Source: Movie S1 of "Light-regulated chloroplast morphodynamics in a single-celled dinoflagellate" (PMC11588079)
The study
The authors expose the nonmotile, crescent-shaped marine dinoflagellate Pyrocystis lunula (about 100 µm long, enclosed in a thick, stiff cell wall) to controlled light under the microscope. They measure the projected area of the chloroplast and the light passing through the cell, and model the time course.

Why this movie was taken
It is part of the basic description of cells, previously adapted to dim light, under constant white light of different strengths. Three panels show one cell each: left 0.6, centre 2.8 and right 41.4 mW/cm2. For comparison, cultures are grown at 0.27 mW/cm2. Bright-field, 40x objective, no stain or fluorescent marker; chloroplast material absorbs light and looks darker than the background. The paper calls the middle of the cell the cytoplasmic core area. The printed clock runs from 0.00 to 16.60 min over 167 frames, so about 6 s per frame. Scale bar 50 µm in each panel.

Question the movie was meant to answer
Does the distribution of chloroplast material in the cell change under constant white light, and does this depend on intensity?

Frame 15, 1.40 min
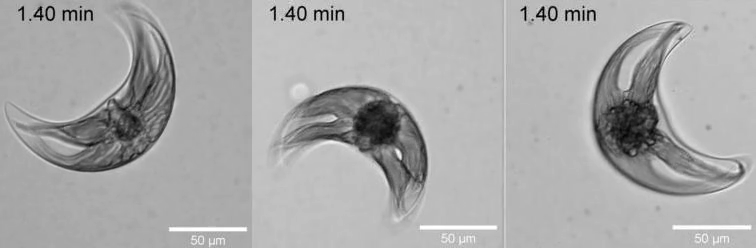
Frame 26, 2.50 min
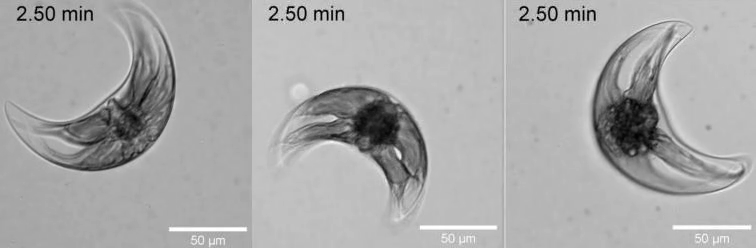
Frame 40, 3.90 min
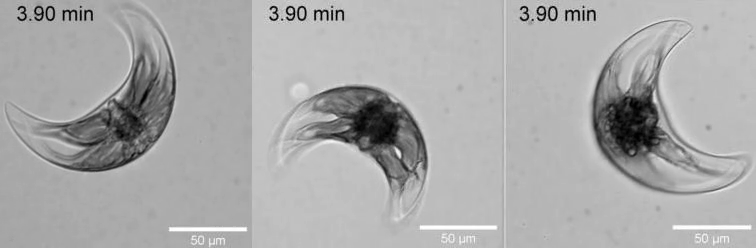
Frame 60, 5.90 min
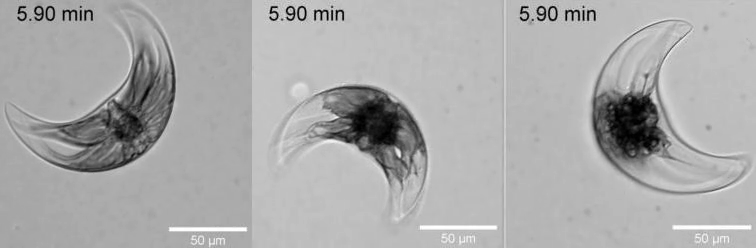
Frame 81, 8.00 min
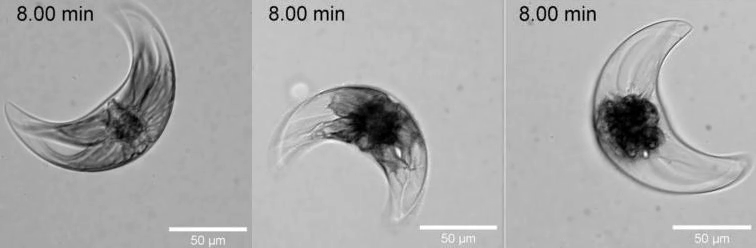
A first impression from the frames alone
Chloroplast retracts, then re-extends under unchanged light. Frames: strands leave one arm tip by about 1.4-1.8 min and the other arm pales until about 3.3 min. From about 5 min strands lengthen tipward again and level off near 14 min without fully refilling. The wall stays equally sharp, so this is not simple defocus. Inference: the response has an adapting part that reacts to the step up in light (about twice growth irradiance), and sustained contraction may need a stronger or separate signal. This is not simply a weaker version of the bright-light response.

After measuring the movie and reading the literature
Dim light makes algal chloroplast retract, then return
When this dim-adapted algal cell is put under slightly brighter steady light, its chloroplast pulls away from the cell tips for about four minutes and then creeps part of the way back, which the source paper already reports, plots and models.

Two limits first. The test that would tell the explanations apart, a second dim step after recovery, is not in the material. And the movie has one cell at this intensity, with no baseline before the light.

What is seen is clear. In the 0.6 mW/cm2 cell (1 of 1) the dark area falls to 0.83 of its start by 3.3 min and climbs to 0.93, against frame noise of 0.002; realigning every frame gives 0.85 and 0.95. Both arms do it, the lower-left recovering 69% of its lost outer area and the upper 52%. The background is steady, the shift is at most 1.4 pixels, and the convex wall stays sharp. Sharpness does fall near one tip, so focus there is less well controlled. The two brighter cells fall and stay down.

None of the five other movies applies constant dim white light. S3 and S6 stay contracted until the switch to red.

The paper already has this. The text describes the contraction and re-expansion at 0.6 mW/cm2. Fig. 1D plots it with a model, Fig. S2A shows this very cell, and Fig. S4E shows six of six cells dipping and returning, though three of them by only 2-3%. My return time, 7.7 min, agrees with their 7.2 min. They also compare it with plants, where intermediate blue light gives avoidance followed by accumulation.

The cause is untested. The authors propose a second, repressive sensor; the reader proposed adaptation to the step. The first fits this cell better (R2 0.954 against 0.884), but neither fit is well determined. Late upward drift in two of four cells at 14.5 mW/cm2 and at least one of six at 32.4 hints that recovery is not confined to dim light. Fig. S5C points the other way: a large population in intermediate light of unstated strength contracts by about 2% and stays level for 30 min, with no rebound. So I claim the transient only for the 0.6 mW/cm2 setting.

One detail I did not find in the paper is that the core goes on darkening while the arms refill, at 25 of 25 core positions tried. It is one cell, fine texture in the core changes a little, so local focus may contribute, and in S3 the core clears in red light. It is a lead, not a finding. Overall: a sound observation, already reported, plotted and modelled in the source paper.

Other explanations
1. Adaptation of one pathway to the step (the first reader's idea). For: partial return under constant light; 2 of 4 cells at 14.5 mW/cm2 and at least 1 of 6 at 32.4 also drift upward late. Against: worse fit here (weak); no rebound in the mean at 2.8 and above; in Fig. S5C a population (1,508 control cells in the legend) in intermediate light drops about 2% and then stays level to 30 min, with no rebound, then contracts further on a stronger step (intensity not stated there, average of many cells). That plateau speaks against any general transient at intermediate light, the authors' included. About 40%.
2. Focus or lamp drift. For: loss of sharpness near one tip. Against: steady background, convex wall 0.98-1.00, strands move in both arms. About 3%.
3. Spontaneous or circadian movement. For: no baseline before the step. Against: 6 of 6 authors' cells dip at about the same time after onset; S3's red-light baseline is flat at 0.97-1.0, one cell. About 2%.
4. Handling or mounting. Against: S2 and S3 are steady until the light comes on; not excluded for this cell. About 2%.

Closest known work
PMC11588079 (opened; text read in part, figures as listed): the same cell, the same observation and an opposing-signal model. Nothing about the dip and return is left as new. It differs only in naming a second repressive sensor where the reader names adaptation to the step.
PMC5014152 (opened at passages): intermediate continuous blue light (5-10 umol m-2 s-1) gives avoidance then accumulation in Arabidopsis, citing Luesse et al. 2010; 2-20 s pulses give transient avoidance then accumulation. Same biphasic order and competing signals; differs in organism and in having separate disc-shaped chloroplasts. Luesse et al. 2010 was not found or read.
Left over: only the core detail under novel_case.

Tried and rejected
Lamp drift, stage shift, repeated frames: none large enough. Total optical density as a marker of the dip: flat within about 4%. Darkest threshold (0.6): no dip, because it follows the darkening core and thickened strands (inference). S8's unstimulated half: threshold-dependent. Model comparison on this cell: favours opposing sensors, but neither fit is well determined. White frames in S2 and S3 were not compared with red ones, because apparent absorption jumps with the lamp. S6 as a same-irradiance test: Methods give 0.6 mW/cm2 for blue stimulation, but Table S1 lists 3 for Fig. 3G, and its fluorescence dims during contraction, so no conclusion.

